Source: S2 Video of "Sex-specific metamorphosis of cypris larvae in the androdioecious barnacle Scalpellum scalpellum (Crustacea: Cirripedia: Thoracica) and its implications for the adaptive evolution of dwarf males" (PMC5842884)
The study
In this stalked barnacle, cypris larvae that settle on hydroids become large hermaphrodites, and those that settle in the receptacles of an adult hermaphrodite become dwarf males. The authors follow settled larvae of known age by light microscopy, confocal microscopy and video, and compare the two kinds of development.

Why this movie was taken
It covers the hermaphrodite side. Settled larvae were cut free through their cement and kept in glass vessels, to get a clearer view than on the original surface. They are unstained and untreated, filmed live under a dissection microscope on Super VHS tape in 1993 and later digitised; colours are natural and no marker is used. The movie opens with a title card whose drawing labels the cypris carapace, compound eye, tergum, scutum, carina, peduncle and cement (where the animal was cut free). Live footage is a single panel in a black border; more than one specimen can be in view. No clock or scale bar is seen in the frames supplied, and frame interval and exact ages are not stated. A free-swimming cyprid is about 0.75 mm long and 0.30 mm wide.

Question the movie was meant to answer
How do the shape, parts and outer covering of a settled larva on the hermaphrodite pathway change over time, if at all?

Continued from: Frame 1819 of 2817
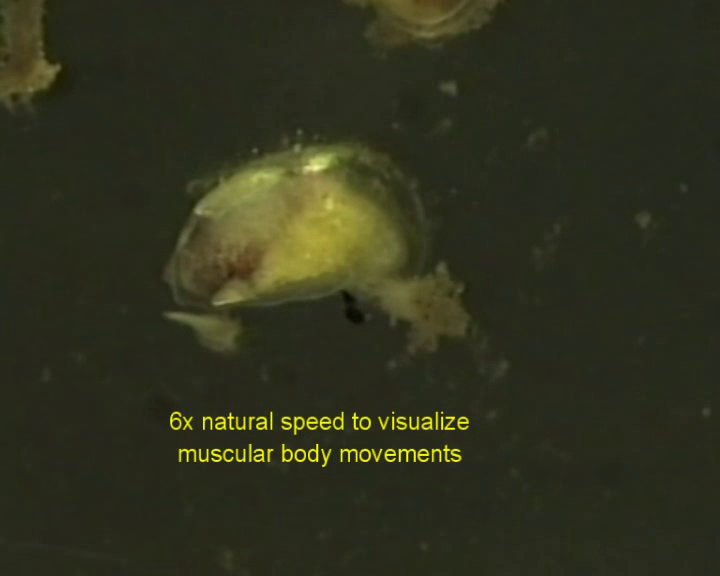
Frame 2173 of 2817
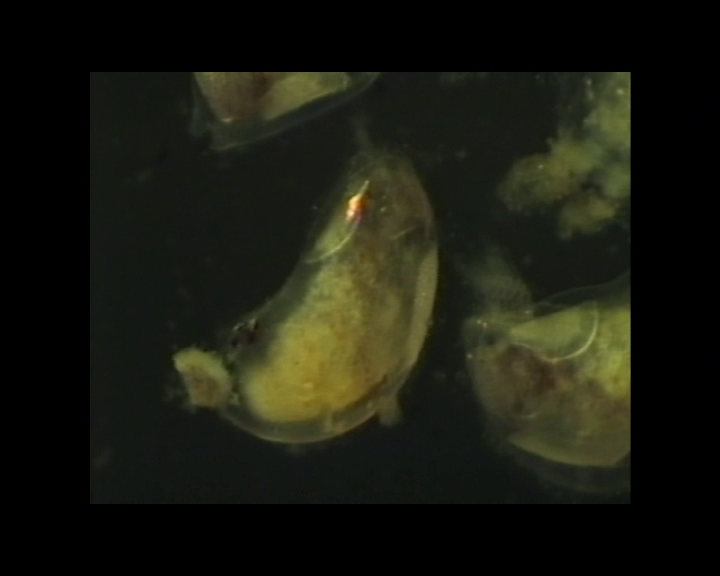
The hermaphrodite captioned 4-5 days has a longer, curved body with a thick, reserve-filled peduncle running from the cement end toward the plated capitulum. It is one of the four animals of the opening view, labelled there as having a developing peduncle, now seen at about twice the magnification with the same neighbours. It does not visibly grow or flex during the shot, so the captioned "further body elongation" rests on comparison with other individuals.

The yellow reserves, compact in the 3-4 day animal, here grade as grainy tissue from the peduncle toward the capitulum, so they are probably being spread and used as the stalk forms. Epidermal growth, with body fluid stretching the new cuticle, is a likely mechanism. A crisp curved edge on the ventral side, probably the scutum, and the long dorsal carina show plates becoming better defined alongside the stalk; a neighbour has a similar rounded plate.

Dark eye remnants remain outside the tissue on the concave side near the cement. A clear layer still borders the peduncle's base, but whether it is residual carapace or new cuticle is uncertain.

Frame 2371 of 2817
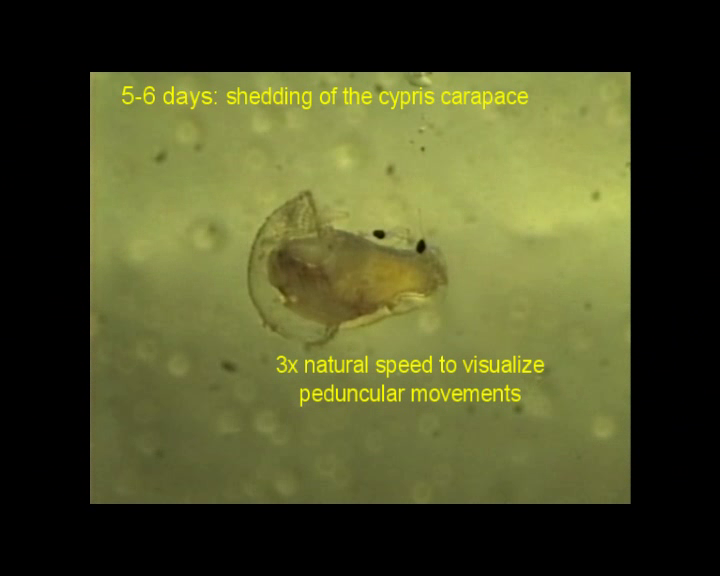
At 5-6 days the hermaphrodite is leaving its larval carapace, and its peduncle has begun to move. Two new animals appear, so the shedding sequence is a comparison and not one continuous event. In the first, which stays still, a nearly empty clear shell hangs from the back, while the body tapers through a reserve-filled peduncle to the cement. In the second, the carapace still hoods the capitulum but stands well away from it. The body probably leaves through the ventral gape between the valves while the shell slips backward, as in Balanus amphitrite, where strong body contractions bring this about (PMC3364257).

In the second animal, played at 3x speed, the peduncle shortens: the expelled eye near its tip closes the distance to the other eye by about an eighth, while nearby debris holds still. Muscles working against body fluid would explain this. They could loosen the carapace, but the shell does not slip here. The eyes stay beside the peduncle, so they are shed separately from the carapace. The first animal keeps a clear border after losing its shell, so some clear layers seen earlier may be new cuticle.

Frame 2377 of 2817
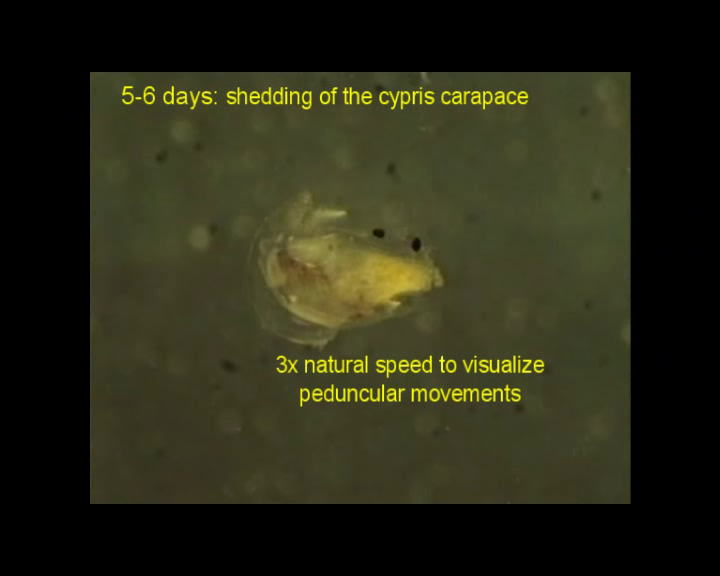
The peduncle probably draws its cemented end slightly toward the capitulum. The expelled eye nearest the cement moves with the peduncle tip by about the same small amount, while the other eye, the capitulum and nearby debris hold still. A tilt or drift of the whole animal would not readily do this, so local muscle shortening against body fluid is likely. The eye is therefore probably tethered close to the peduncle tip. The shift coincides with a lighting change that could hide a cut, so its speed is uncertain, and it has nearly stopped by the end.

The carapace has not come off; it only looks fainter because clear cuticle reflects little of the new light. The same light shows dense yellow reserves still filling the peduncle, with red-brown tissue and pale plate edges in the capitulum. This animal has therefore begun moving its stalk before exhausting its probable larval fuel, and not all individuals spread it evenly by this age.

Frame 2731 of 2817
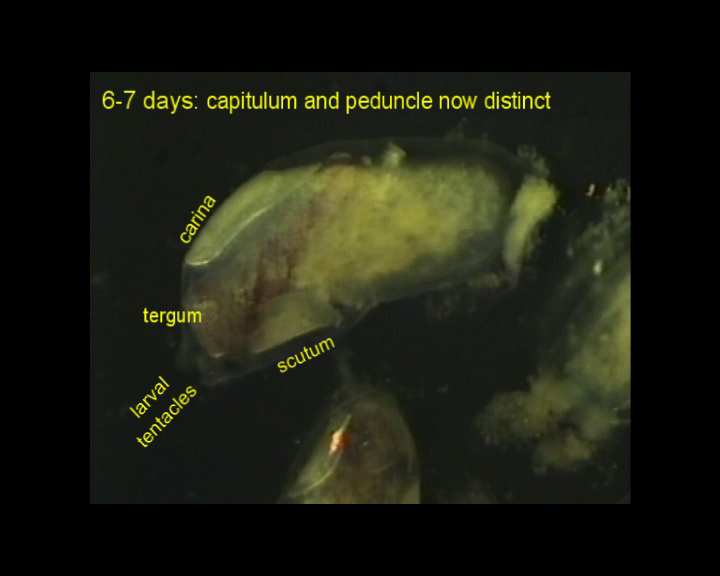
The peduncle now works as a reversible muscular stalk. In the 5-6 day animal it re-extends: its tip and the eye tethered there move away from the capitulum, and the tip also swings toward the side where the eyes hang, while the other eye moves much less. After a cut, the stalk lengthens again almost to its resting length. The shortening seen near the end of this sequence is the same footage repeated, so it is not a second contraction. Body fluid pressure probably lengthens the stalk when muscles relax. The carapace remains around the capitulum, so complete shedding is not seen in this animal.

The animal captioned 6-7 days is the one labelled peduncle developed in the opening group, enlarged. It has a distinct peduncle and capitulum, with carina, tergum and scutum labelled and no carapace hood apparent. Its stalk slowly shortens and then holds: a peg on its back and the cement come about a tenth closer while a neighbour stays put, arguing against drift.

Yellow reserves still fill the peduncle, and red-brown tissue marks the developing capitular body. The labelled "larval tentacles" at its free end may be remnant larval appendages; no feeding limbs are seen working.

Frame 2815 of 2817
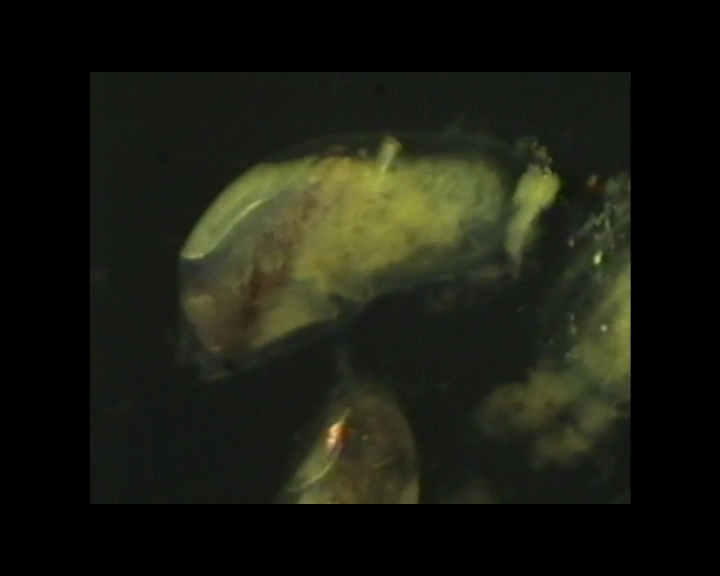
The 6-7 day hermaphrodite relaxes its stalk: the cement and the peg on its back move apart again, recovering a little under half of the earlier shortening, while the neighbour holds its place. Even this well-formed peduncle therefore contracts and re-extends. The small displacement at the very end carries the neighbour along too, so it is not a contraction.

With the labels gone, a small pale patch near the capitulum's free end is probably the tergum, well separated from the carina and scutum. Such gaps suggest plates that start as separate patches and would enlarge later. The wisps called larval tentacles trail from the free end without beating, and reserves still fill the peduncle, so the animal is probably still living on larval stores.

Across specimens, the movie supports eye loss and plate formation inside the carapace, then stalk elongation and carapace shedding. Cut-free animals show these stages without a hydroid attachment, though none is followed throughout. The 4-5 and 6-7 day animals lie side by side in the opening group, captioned 3-6 days, so their difference compares individuals and their exact ages are uncertain.

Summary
The settled hermaphrodite rebuilds itself inside its larval shell, then extends a stalk and sheds the shell. Ages come from captions, and different specimens are compared, so the sequence is inferred. At 1-2 days (frame 817) a cyprid-shaped carapace still encloses scattered reserves and the compound eye, which anterior contraction pulls toward the cement and mostly releases (frames 756-806); there are no plates or peduncle. By 3-4 days (frames 1135-1429) the body has withdrawn from the carapace, a carina lies along the back, reserves, probably lipid and yolk, fill the peduncle rudiment, and its front contracts slowly, hauling the cement with it. In other specimens the eyes then hang outside the body while the carapace remains, and the capitulum flexes toward the belly and then the back inside a stationary casing (frames 1686-1819, 6x speed). By 4-5 days (frame 2173) the body is longer, with a thick peduncle. At 5-6 days (frames 2252-2476) one animal's carapace hangs almost free, while another's stalk shortens and re-extends. At 6-7 days (frames 2571-2815) carina, scutum and tergum stand apart on the capitulum, and the stalk again shortens and partly re-extends. Muscles acting against body fluid probably drive the movements; growth is too slow to see within a shot.

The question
Yes: shape, parts and covering all change. A cyprid-shaped larva becomes an elongated juvenile with distinct capitulum and peduncle (frames 817, 1285, 2173, 2815). It gains carina, scutum and tergum and loses its compound eyes (frames 1285, 1783). The carapace first stands off the body, then comes away at about 5-6 days (frames 1135, 2252). The movie answers partly to clearly: the direction of change is clear, but no individual is followed through it. The 4-5 and 6-7 day animals are two of the four filmed together at the start under a 3-6 day caption (frames 481, 2173, 2815), so they are not independent time points and the older age does not fit that caption. Complete carapace shedding is never filmed, and part of the 5-6 day sequence is repeated footage (from about frame 2461). The movie cannot show that cutting the animals free leaves timing unaffected, nor how dwarf males compare. The opening drawing (frame 1) is the authors' interpretation, not independent evidence.

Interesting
1. Expelled eyes stay near the attached end, and one follows the peduncle tip as it shortens and swings (frames 2361-2416). They may hang from old cuticle tied to the antennules, making eye loss a separate step from carapace shedding; in Balanus amphitrite eyes and antennular cuticles are expelled together, loosely attached, before the carapace goes (PMC3364257). Moderately sure; serial sections or electron microscopy of the tether would test it.

2. Movement appears at every main stage and is reversible: the eye is pulled and mostly released at 1-2 days (frames 756-806), the capitulum nods toward the belly and then the back (frames 1686-1819), and older stalks shorten by about a tenth to a fifth along the measured stretch and re-extend (frames 2361-2476, 2571-2815). Flexing may work the body out of its old cuticle before serving the stalk. Sure of the movement, less of its role, since no carapace is seen to slip. Reversible muscle relaxants, with carapace loss scored against controls, plus phalloidin staining, would test it.

3. Reserves gather into one mass in the future peduncle and still fill it at 6-7 days (frames 1285, 2815). The stalk may be a fuel store for growth before feeding. A guess: their chemistry is unknown and specimens differ. Lipid staining and repeated imaging of individuals, fed and unfed, would test it.

